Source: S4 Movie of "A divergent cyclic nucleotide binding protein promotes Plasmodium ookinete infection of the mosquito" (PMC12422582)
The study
The authors study CBP-O, a putative cyclic nucleotide-binding protein of the rodent malaria parasite Plasmodium berghei. They delete or truncate its gene and test the ookinete, the crescent-shaped stage that forms in the mosquito after a blood meal.

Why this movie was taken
It is part of the in vitro motility assay. It is a magnified view of PbΔCBP-O ookinetes (whole gene deleted); S3 Movie is the wild-type counterpart. Cultured ookinetes were purified on a magnetic column, mixed 1:1 with Matrigel, sealed under a coverslip, held at 21°C for 30 min and imaged with a 40X objective. One greyscale panel. The mutant carries a constitutive GFP cassette in place of the gene; a version in an RFP-expressing line also exists, and the channel and line shown are not stated. The signal is presumably a whole-cell label and does not show CBP-O. The Methods give one image every 20 s for 15 min, which fits the 45 frames; no clock or scale bar is printed.

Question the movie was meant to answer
Do ookinetes without CBP-O change position or orientation in the gel over the recording, and if so, how?

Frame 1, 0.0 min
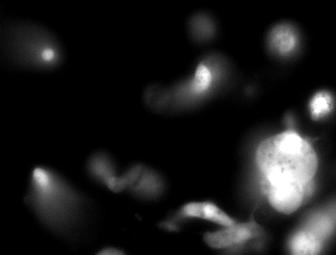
These are *Plasmodium berghei* ookinetes, the crescent-shaped cells that zygotes become in the mosquito gut and that must glide out of the blood meal and cross the midgut wall. In other work, the ookinete secretes adhesins such as CTRP from micronemes at its apical end, and actomyosin anchored to the inner membrane complex drives them rearward, pushing the cell forward, often along a corkscrew path in gel. Cyclic GMP, acting through protein kinase G, helps sustain this. CBP-O might bind such a nucleotide, so deleting it tests whether the cells can still glide or turn in Matrigel.

At the start, the mutant culture has produced elongated cells: a bent one lies near the centre, and a slender, arched one touches a neighbour below the large bright cluster, so at least some parasites have taken on an elongated form. Several cells lie obliquely, one end sharp and the rest blurred, as expected in a three-dimensional gel. The round bodies may be unfertilised females, zygotes or ookinetes seen end-on. The cluster is probably several parasites stuck together, its saturated signal hiding their boundaries. The label fills whole cells, so it reports shape and position, not CBP-O or signalling. One frame cannot show whether any cell is gliding.

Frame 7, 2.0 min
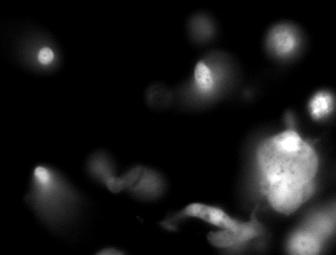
Some mutant ookinetes are still moving, but they mostly turn or shift in place rather than travel. The centre cell keeps its sharp end almost where it was while its blurred body fades on one side, so it is probably pivoting or tilting through the gel. At upper left, the small bright spot gradually widens into a disc with dark specks, probably pigment, as if a steeply angled cell is sliding or tilting through the focal plane. The arched cell shifts its bright body slightly toward its neighbour while its far tip stays put. Dark specks shift within the cluster, so its contents are moving, but its fading bright patches report nothing reliable about turning, because both began saturated and the upper one still is. The round bodies stay in place, so stage drift cannot explain these changes.

The motor therefore probably still generates force without CBP-O, but two minutes is too short to judge net progress. The blurred ring beside the centre cell now looks separate, so my "bent" cell was probably two overlapping cells.

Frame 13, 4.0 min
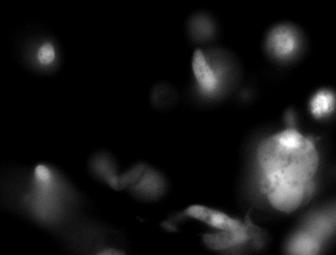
The centre ookinete is still reorienting in the gel. From about 2.7 min its pointed end creeps outward by roughly one cell width or less, and more of its body comes into focus while the blurred part beneath it shrinks. It is probably tilting toward the focal plane, perhaps with a short forward slide; one plane cannot separate the two. Its tip, nearly fixed earlier, is now moving, but the cell has not left its place.

The lower-left cell behaves differently: its sharp end stays put while the blurred body swings beneath it, as if pivoting around an anchored tip. The new faint haze around it late on may be another, deeper cell. The arched cell holds its shape as its neighbour's lobe shifts sideways.

Within the cluster, dark specks, probably pigment, rearrange while the outline holds, so its contents move without the group travelling. The upper bright patch shrinks mainly because it falls below saturation. Force production without CBP-O still looks likely, but sustained gliding is not evident.

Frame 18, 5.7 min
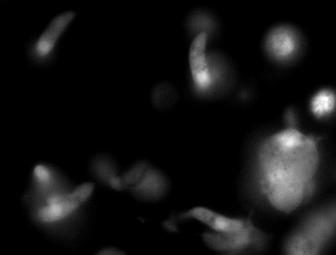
At least two mutant ookinetes now appear to be gliding forward, so the motor can push cells through the gel without CBP-O. Beneath the lower-left tip, another cell rises from depth: its end appears as a small spot at 4.3 min, then draws out into a crescent as that end advances a little over half an ookinete length by 5.7 min. The body fills in behind from about the same place, which fits sliding up along a curve better than tilting. The upper-left disc opens into a crescent the same way, its narrow end extending while the other end stays near its entry point.

The centre ookinete extends its front by about a fifth of an ookinete length and curves more. Its bright rear shifts only slightly, so part of this may still be tilting into focus. My view that cells mostly turn in place was too cautious, and some of the lower-left "swing" was probably this deeper parasite.

The anchored tip, round bodies and cluster stay put, so motility varies between cells.

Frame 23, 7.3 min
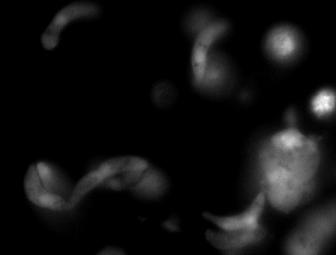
Gliding is now clear: several ookinetes without CBP-O travel along curved paths, so the protein is not essential for motor force or forward movement. The crescent at lower left advances its front about two-thirds of a cell length, over the stationary pair beside it, and its rear starts to leave its old place. Its bend also reverses near 6.0 min: a body that had bowed one way becomes S-shaped, then arches the other way. Reversal during forward travel fits a corkscrew path better than tilting.

From the same spot, a second parasite emerges at about 6.0 min and heads the opposite way, curling around the anchored tip by 7.3 min. Opposite headings, with unmoved round bodies, rule out flow.

The upper-left and centre cells extend their fronts around an arc, and those fronts then blur, probably leaving the focal plane. The arched cell also moves: its thin end slides forward and parts from a small labelled body that stays behind, while its other end turns up toward the cluster. That small body was probably what looked like a fixed far tip.

Whether speed matches wild type cannot be judged here.

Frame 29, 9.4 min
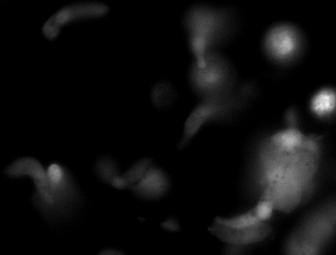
Sustained gliding without CBP-O is now clear in one ookinete. The crescent leaves the pair, and its narrow rear travels about one and a half cell lengths in two minutes, its broad end leading throughout. If the cell is about 10–12 µm long, that is roughly 7–9 µm/min, within the wild-type averages of 5.8 (PMC2742896) and 10.5 µm/min (PMC4286792) reported in Matrigel; without a scale bar this is only a rough guide.

Its bend reverses twice: the arched body straightens and flips at about 7.7–8.0 min, then flips back at about 9.0 min as its front blurs out of focus. Repeated alternation while advancing fits a corkscrew path seen from the side, so the mutant probably keeps its curved shape and helical steering.

The parasite beside the lower-left tip bends its front outward, and from about 8.4 min the tip, fixed until now, shifts away by about its own width. The bowed body probably levers it aside.

The upper-left and centre cells creep, although the centre cell's front is lost in depth. The arched cell's thin end still trails as its other end shrinks to a bright spot, probably turning steeply. Round bodies stay put.

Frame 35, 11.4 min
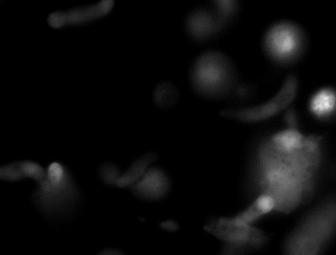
The free crescent keeps gliding and reverses its bend again, which strengthens the case that a mutant without CBP-O follows a helical path. Its blurred front returns to focus by about 10.0 min, when most of the body is straight. The front then turns up past the cluster, and by 10.4–10.7 min the cell bows the other way. Bends of the same sense now recur about every two and a half to three minutes, so that is probably one turn. Wild-type ookinetes took about 1.6 min per turn in one Matrigel study (PMC4286792), but conditions differ. Its narrow rear follows by roughly two-thirds of a cell length, slower than before, although movement in depth is hidden.

The centre ookinete leaves its place: it draws its thin end off the round body it had overlapped, and its blurred body curves away past the top of the view, so it too is travelling. Beside the displaced lower-left tip, a parasite hardly moves until about 10.7 min, then pushes its front out of view. The arched cell draws its thin end toward its bright end, probably steepening in depth. The upper-left cell shifts slightly and straightens. Round bodies and cluster stay put, so each moving cell is driving itself.

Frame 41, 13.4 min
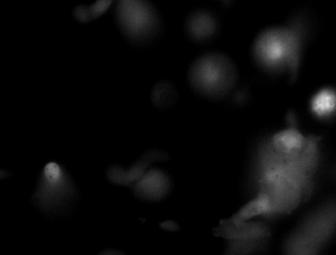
The free crescent now presses on its surroundings hard enough to move another cell. Its rear travels a little over half a body length by 12.0 min as its front squeezes past the upper round body, then creeps for the rest of the interval. That round body shifts by roughly a third of its own visible width, sideways away from the crescent and also back against its direction of travel, while the other round bodies stay put. The crescent probably shoves it aside and, through rearward traction, drags it or the gel backward. The contact may also slow the crescent, although movement in depth could hide part of its advance.

Other mutants also make progress. The parasite beside the lower-left tip glides almost entirely out of view, and the tip drifts back by a small part of its earlier shift, as expected if that parasite had been pressing on it. The upper-left cell advances its rear about a third of a length and bends. In the pair near the lower-left cells, a slender parasite slowly curls its front over its round neighbour. The arched cell's bright end dims and lengthens after 12.7 min, probably tilting back toward the focal plane.

A broad, blurred body enters beside the upper-left cell from 12.4 min; it could be gliding or being pushed.

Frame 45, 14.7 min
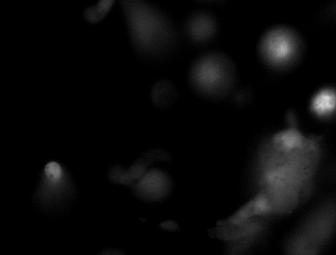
The free crescent pulls clear of the round body it had been pressing on, so the obstacle delayed this mutant without stopping it. Its narrow rear still hangs beside that body at 13.7 min, slides up past it by 14.0 min, and by 14.7 min the parasite has left view, either past the edge or into depth. The round body is most displaced at 13.7 min, then drifts back by about half of its displacement as the crescent leaves. That supports the earlier shove and probably reflects recoil of the elastic gel, with the rest lost to lasting deformation or slower recovery.

The blurred newcomer at the top advances and exposes a tapered rear, so it is probably gliding rather than being pushed. The upper-left cell beside it brings its rear forward by about a third of its visible length. The arched cell lengthens again, probably levelling toward the focal plane, while the slender cell of the pair, the lower-left tip and the cluster barely move.

Over the recording, ookinetes without CBP-O glide, turn and probably corkscrew, though unevenly; whether their speed is normal needs the wild-type comparison.

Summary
Ookinetes are thought to glide when surface adhesins, gripped by the substrate, are driven rearward by actomyosin beneath the membrane. Without CBP-O, this machinery still moves cells through the gel. For the first 4 min, most cells only seem to tilt or pivot. By 5.7 min, parasites near the lower-left tip and at upper left extend forward into focus, and by 7.3 min one free crescent is clearly travelling. Its rear covers about two body lengths from 7.3 to 11.4 min, and its bend reverses four times, at about 6, 8, 9 and 10.3 min, consistent with a helical path. It then presses against a round body, pulls past it and leaves view by 14.7 min. The centre ookinete leaves its place by 11.4 min, exposing a round neighbour. The upper-left cell's rear advances most of a body length between 7.3 and 14.7 min. The lower-left tip is pushed aside by about its own width between 8 and 9.4 min. The cluster and most round bodies stay put. Signal falls unevenly, by about two-thirds in the cluster but under a third in round bodies, so bleaching probably contributes but may not be the only cause.

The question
Yes: several ookinetes without CBP-O change both position and orientation. The free crescent shows this best, gliding away from the pair at 7.3 min to beside the cluster at 11.4 min and alternating its bend on the way. The upper-left and centre cells also move and turn, while nearly fixed round bodies exclude drift or flow as the cause. The movie answers the question clearly for these cells, but only partly for the population: few are seen, and cells moving in depth are hard to follow. In the companion tracked movies, which carry scale bars, many cells of both genotypes cross several tens of micrometres, so no gross loss of travel is apparent; a subtler change in speed or motile fraction needs measured populations. The wild-type close-up is described as left-handed helical motion. This single plane does not show which way is up, so the mutant's handedness cannot be read.

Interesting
1. The upper round body shifts sideways and rearward as the crescent squeezes past (12.0–13.7 min), then recovers about half of that once it leaves. The lower-left tip likewise shifts as a parasite bows against it and partly returns. This suggests gliding force strains an elastic gel. I am moderately sure; beads in the gel could measure displacement and force in mutant and wild type.

2. The crescent's alternating bends suggest a helical turn every two and a half to three minutes, against about 1.6 min reported for wild type in another Matrigel study (PMC4286792). I am confident of the reversals, less so of the helix, and one cell under different conditions does not show slowing. Fast three-dimensional imaging could measure period, pitch and handedness, and show whether CBP-O affects them.

3. A small labelled body stays where the arched cell's far end first lay, after that cell has moved away (from about 6.7 min). It could be shed parasite material, or an unrelated fragment that was always separate. I am unsure; membrane dye, adhesin staining and three-dimensional imaging from the start could distinguish these.

